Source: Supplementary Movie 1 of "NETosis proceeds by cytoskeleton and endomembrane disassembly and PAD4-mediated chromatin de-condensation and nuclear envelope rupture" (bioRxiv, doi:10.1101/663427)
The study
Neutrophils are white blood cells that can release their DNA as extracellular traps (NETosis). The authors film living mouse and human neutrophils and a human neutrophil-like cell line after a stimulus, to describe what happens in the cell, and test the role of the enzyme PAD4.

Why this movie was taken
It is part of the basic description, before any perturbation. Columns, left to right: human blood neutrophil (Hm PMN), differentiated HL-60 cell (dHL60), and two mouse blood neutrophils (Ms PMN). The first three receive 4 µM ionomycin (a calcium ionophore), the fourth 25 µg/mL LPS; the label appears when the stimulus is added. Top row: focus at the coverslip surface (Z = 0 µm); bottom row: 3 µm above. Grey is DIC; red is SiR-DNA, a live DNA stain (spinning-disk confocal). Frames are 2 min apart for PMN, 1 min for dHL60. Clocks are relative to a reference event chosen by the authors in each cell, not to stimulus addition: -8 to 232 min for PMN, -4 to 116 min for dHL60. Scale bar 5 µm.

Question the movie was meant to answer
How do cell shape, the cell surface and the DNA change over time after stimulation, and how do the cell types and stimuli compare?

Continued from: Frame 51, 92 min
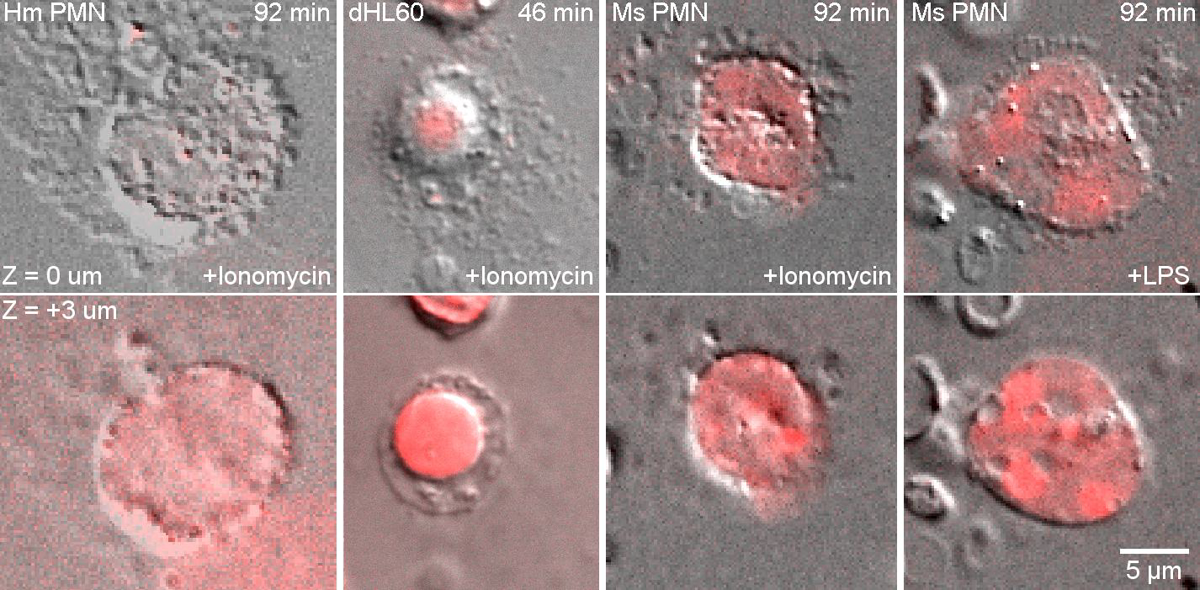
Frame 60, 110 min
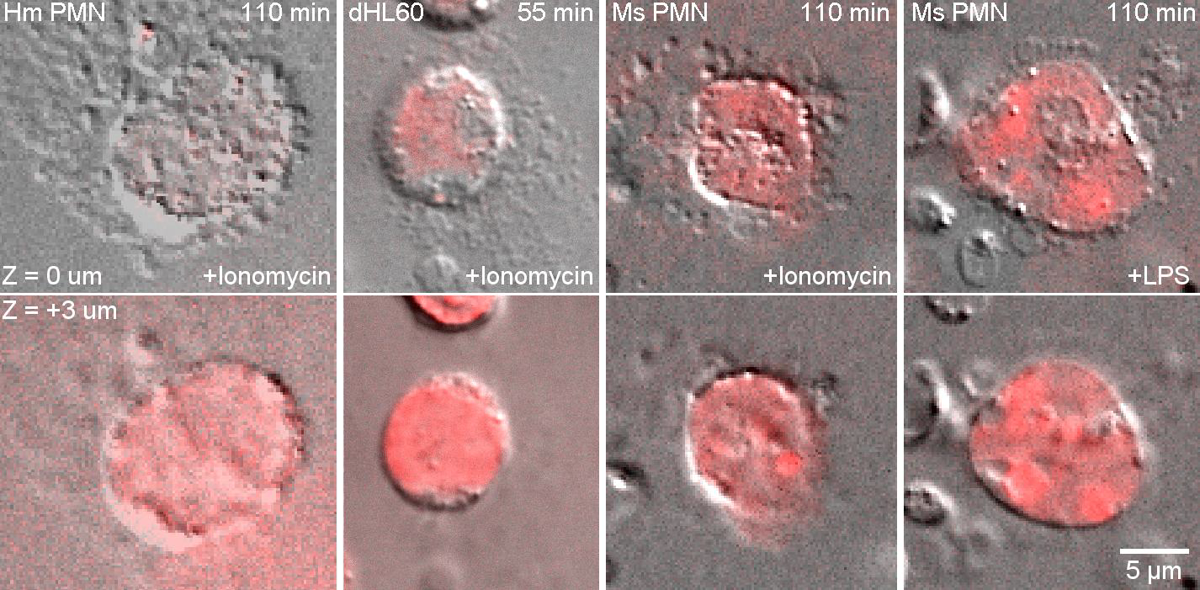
The dHL60 nucleus has now ruptured, and its chromatin expands to fill the cell within one minute. The compact sphere persists through 54 min. By 55 min that boundary is gone, DNA reaches the cell margin at +3 µm and part of the coverslip plane, and DIC relief returns to the cell body. Chromatin swelling that overcomes a weakened lamina and envelope would explain such all-or-none failure, though neither is labelled. A granular, DNA-poor patch at the coverslip is probably displaced organelles.

If the 40-42 min change was plasma-membrane permeabilization, leakiness preceded nuclear rupture by over 10 min, yet the cell boundary still holds in DNA. Passing small molecules is thus distinct from opening a hole large enough for chromatin.

The ionomycin-treated mouse cell's plume slowly enlarges from the same site, supporting a local breach. The human cell's DNA cloud becomes fainter, probably dispersing or drifting out of focus. The LPS cell still retains its DNA and chromocentre-like foci.

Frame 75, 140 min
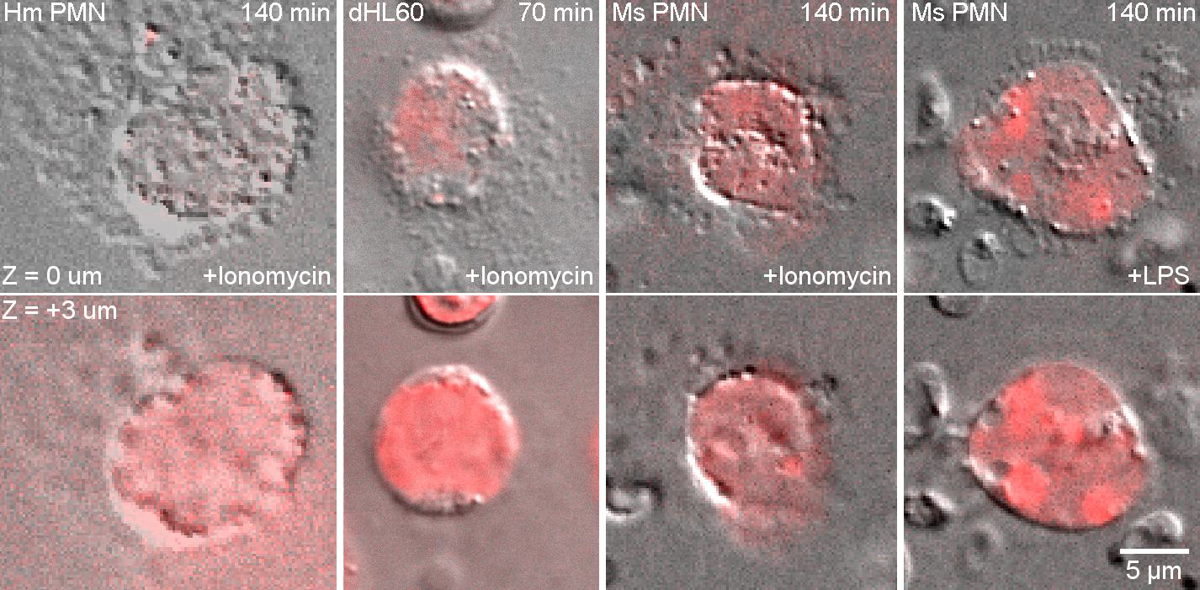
The dHL60 cell begins to lose containment of its DNA, about 14 min after its nucleus ruptured. It holds steady through 68 min; at 69 min it is suddenly wider at +3 µm and its DNA dims slightly. On one flank the edge of the SiR-DNA becomes about twice as diffuse and signal appears beyond the old margin, while the opposite margin moves outward but stays sharp. Blurring on one side only, with nearby shed vesicles still crisp, argues against a focus shift. Swollen chromatin or water entry has probably stretched the leaky membrane until it gave way locally.

The ionomycin-treated mouse neutrophil keeps losing DNA through the same side of its rim. Its plume reaches progressively farther from the cell while the body becomes paler and its brightest chromocentre-like focus fades. This slow transfer suggests that decondensed chromatin is expanding out through a persistent breach, with the compact heterochromatin probably loosening too, although dye loss or bleaching could add to the dimming.

The human cell retains much DNA in its body, so the earlier release was partial. The LPS cell still confines its DNA more than 100 min after nuclear failure, so dispersing chromatin does not by itself promptly open the plasma membrane.

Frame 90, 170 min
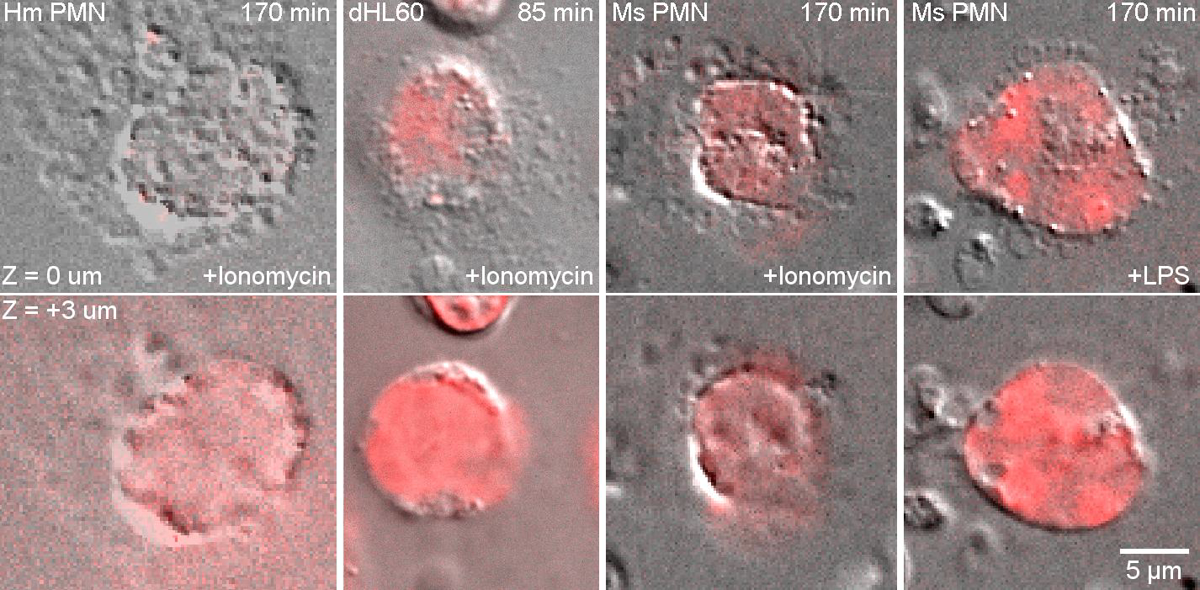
The dHL60 cell goes on releasing DNA through the flank that gave way at 69 min. At +3 µm the soft edge there spreads into a bulge of SiR-DNA, its boundary almost doubling in width between 70 and 85 min, while refractile caps still bound the DNA at two other parts of the rim. The opposite margin keeps moving outward yet stays sharp, so the cell is probably still swelling against membrane that holds there. This fits swollen chromatin pushing slowly through a local weak spot in the plasma membrane.

The ionomycin-treated mouse cell now shows DNA beyond the opposite rim as well as the original plume, so its boundary probably fails at more than one place. Its last bright chromocentre-like focus has nearly vanished, consistent with heterochromatin unpacking, dye loss or bleaching.

The LPS cell still confines its DNA; its foci blend somewhat at +3 µm as the haze around them brightens, but persist near the coverslip. The human cell changes little, keeping much DNA in its body.

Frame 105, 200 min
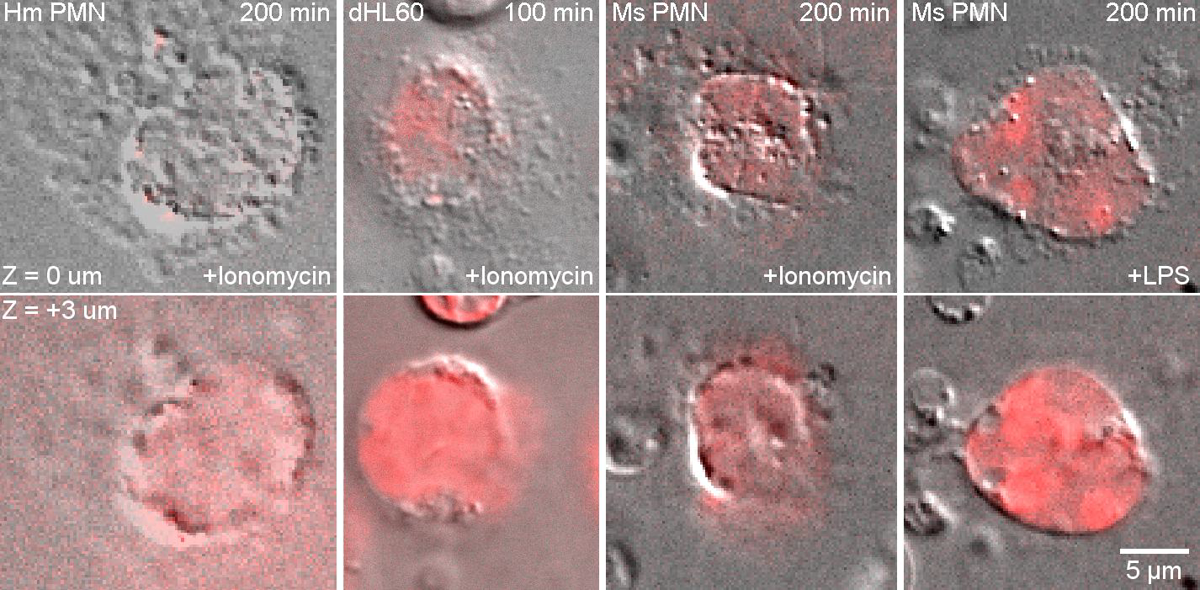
The dHL60 cell is still losing DNA through the flank that gave way earlier, and the leak is slow. At +3 µm the soft-edged bulge becomes a paler, wider haze reaching about 1 µm farther beyond the cell between 85 and 100 min, while the opposite margin stays smooth and the refractile caps remain in place. Continued escape on one side only supports a local breach through which swollen chromatin gradually expands, rather than dissolution of the whole membrane. Most of the DNA is still in the cell body, probably because the entangled chromatin fibres leave as a connected network.

The ionomycin-treated mouse cell keeps diffuse DNA beyond both failed parts of its rim. The original plume barely advances, while the haze at the newer site thickens slightly, so its release has probably slowed as chromatin swelling dissipates without stopping altogether.

The LPS cell still holds its DNA within a sharp margin, and its chromocentre-like foci stay in the same places near the coverslip, suggesting that the dispersed chromatin is barely mixing. The human cell shows no clear new release.

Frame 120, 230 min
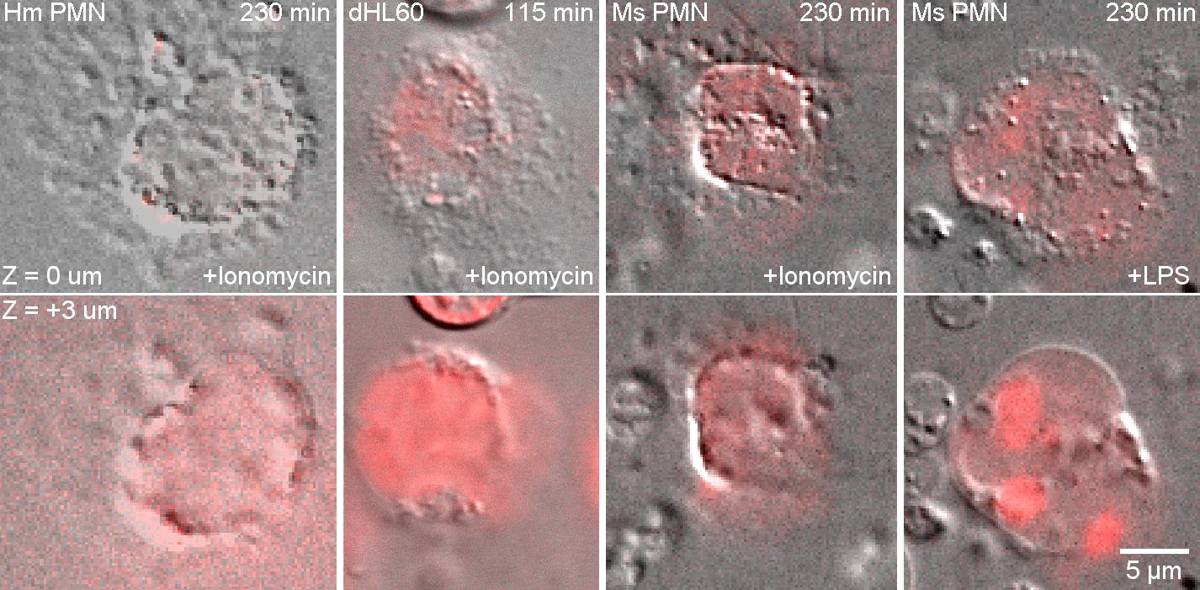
The LPS-treated neutrophil has now lost containment of its DNA, abruptly and about three hours after its nucleus failed. The cell changes little through 224 min. At 226 min its rim fails at one place: SiR-DNA haze appears outside and the neighbouring chromocentre-like focus is pulled about 1 µm toward the gap. Only by 228 min does the opposite flank balloon into a smooth blister and the diffuse SiR-DNA between the foci fall by about half. DNA exit therefore precedes the blister. The plasma membrane probably tore locally, and water entry then lifted it off a weakened cortex elsewhere. The blister holds thin SiR-DNA, so dilution in a swelling cell explains much of the fading, with escape adding to it.

Three chromocentre-like foci remain bright at +3 µm while fading at the coverslip, where shed vesicles stay sharp, so they have probably been lifted. Compact heterochromatin thus stays dense as looser chromatin thins or leaves. LPS therefore reaches the same endpoint as ionomycin, though one cell cannot attribute the delay to the stimulus.

The dHL60 cell's haze creeps about another 1 µm outward from its failed flank, so its slow leak continues. The human cell shows no clear new release.

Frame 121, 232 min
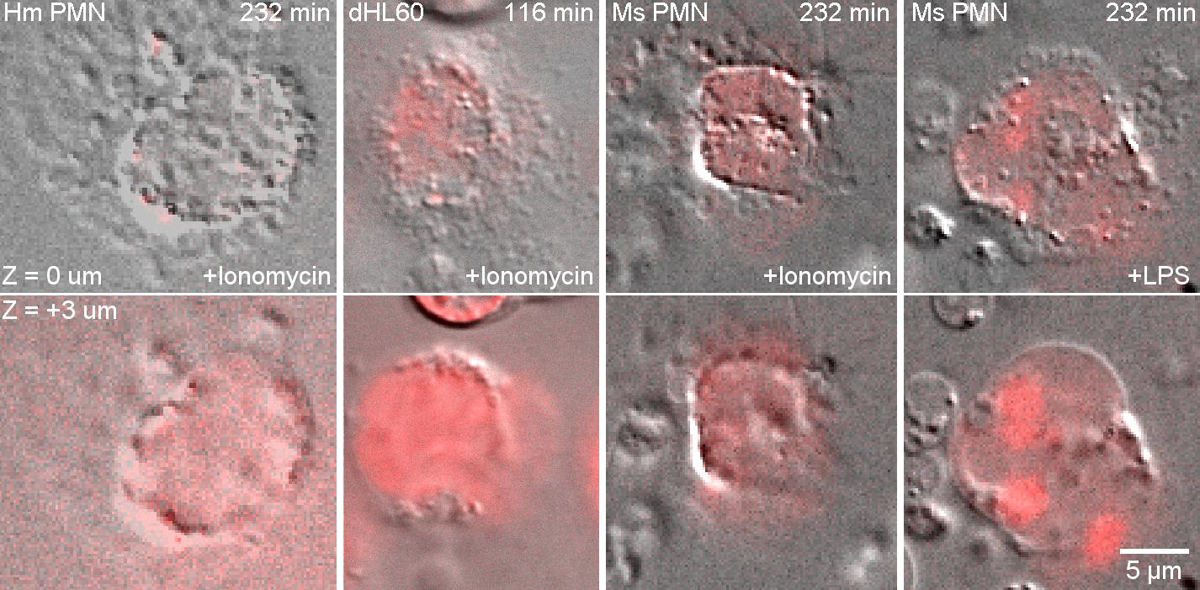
The cells hold their end states over this last interval, so the LPS-treated neutrophil's sudden change was a lasting failure of its boundary rather than a passing fluctuation. Its blister stays inflated, the DNA between the foci remains thin, and the faint haze still extends past the failed rim. The chromocentre-like foci stay bright at +3 µm and only faint near the coverslip.

The ionomycin-treated cells show no clear new release over this short step, and much DNA remains with each cell body.

Across these four cells, both stimuli led through membrane shedding, surface smoothing, nuclear rounding, DNA expansion and later, local escape. Expansion was abrupt in the dHL60 and mouse cells and more gradual in the human cell. The order is shared but the waits vary widely: DNA first passed the cell margin 14 to 38 min after expansion in the ionomycin-treated cells, against about 190 min in the LPS cell. This suggests separate barriers that fail one by one. PAD4's part needs the perturbation experiments.

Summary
Neutrophils keep lobed DNA behind two barriers, the nuclear envelope and the plasma membrane, within an actin-supported cell. Here calcium entry or LPS undid that organisation in steps. Around 0 min the cells shed vesicles, clearest in the blood neutrophils, then smoothed, probably as cortical actin weakened. Nuclei rounded over minutes in mouse cells, but by about 33 min in dHL60. DNA then expanded into the cell body: abruptly at 18-20 min (mouse, ionomycin), 34-36 min (mouse, LPS) and 54-55 min (dHL60), and more gradually from 56-60 min in the human cell, where bright DIC overlap blurs the detail. Chromatin swelling against a failing envelope probably drove this; in human neutrophils, other work assigns rupture of both envelope and plasma membrane to chromatin swelling (PMC6138659). DNA later passed the cell margin: a bud at 58 min that grew into a plume (mouse, ionomycin), a sudden cloud at 88-90 min (human), a soft flank from 69 min that slowly spread (dHL60), and a haze at 226 min (LPS). Much DNA stayed with each cell body.

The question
The movie answers partly. The sequence is clear: ruffled cells with lobed nuclei (-8 min), shed vesicles and smoother margins (2 min), rounded cells with a compact dHL60 nucleus beside cells whose DNA has expanded (66 min), DNA outside the ionomycin-treated mouse cell (140 min), and haze at the dHL60 and LPS rims (232 min). Both stimuli and all cell types broadly share this order, but timing differs widely: DNA waited about 14 min (dHL60), 30 min (human), 38 min (mouse, ionomycin) and 190 min (mouse, LPS) between expansion and first passing the margin. With one cell per condition, the movie cannot assign those differences to species, cell type or stimulus. Clocks set to a reference event also hide the delay after stimulation. Actin, envelope and membrane integrity are unlabelled, so mechanisms remain inferred.

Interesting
The dHL60 cell lost DIC relief at 40-42 min while its nucleus stayed intact and brightened slightly, over 10 min before nuclear rupture. The plasma membrane may become leaky to small molecules before it can pass chromatin. Confidence is fairly good that the loss is real, since neighbouring vesicles stayed in focus; adding fluorescent dextrans of graded size with an envelope marker would test the leak.

Bright foci, probably chromocentres, outlasted nuclear failure in the LPS cell for over three hours, even after its rim failed, but faded in the ionomycin-treated mouse cell. Satellite heterochromatin may resist unpacking, perhaps less under strong calcium. Their persistence is clear, their identity and the stimulus effect uncertain; imaging major-satellite and H3K9me3 or HP1 markers in many cells would help.

DNA left through limited parts of the rim: one flank in dHL60, with refractile caps bounding DNA elsewhere, first one and later a second site in the ionomycin-treated mouse cell, and one gap in the LPS cell, 2 min before its opposite flank blistered. Residual cortex may decide where chromatin exits. Local exit is fairly convincing, the cause a guess; live actin and membrane markers with local cortex disruption could test it.

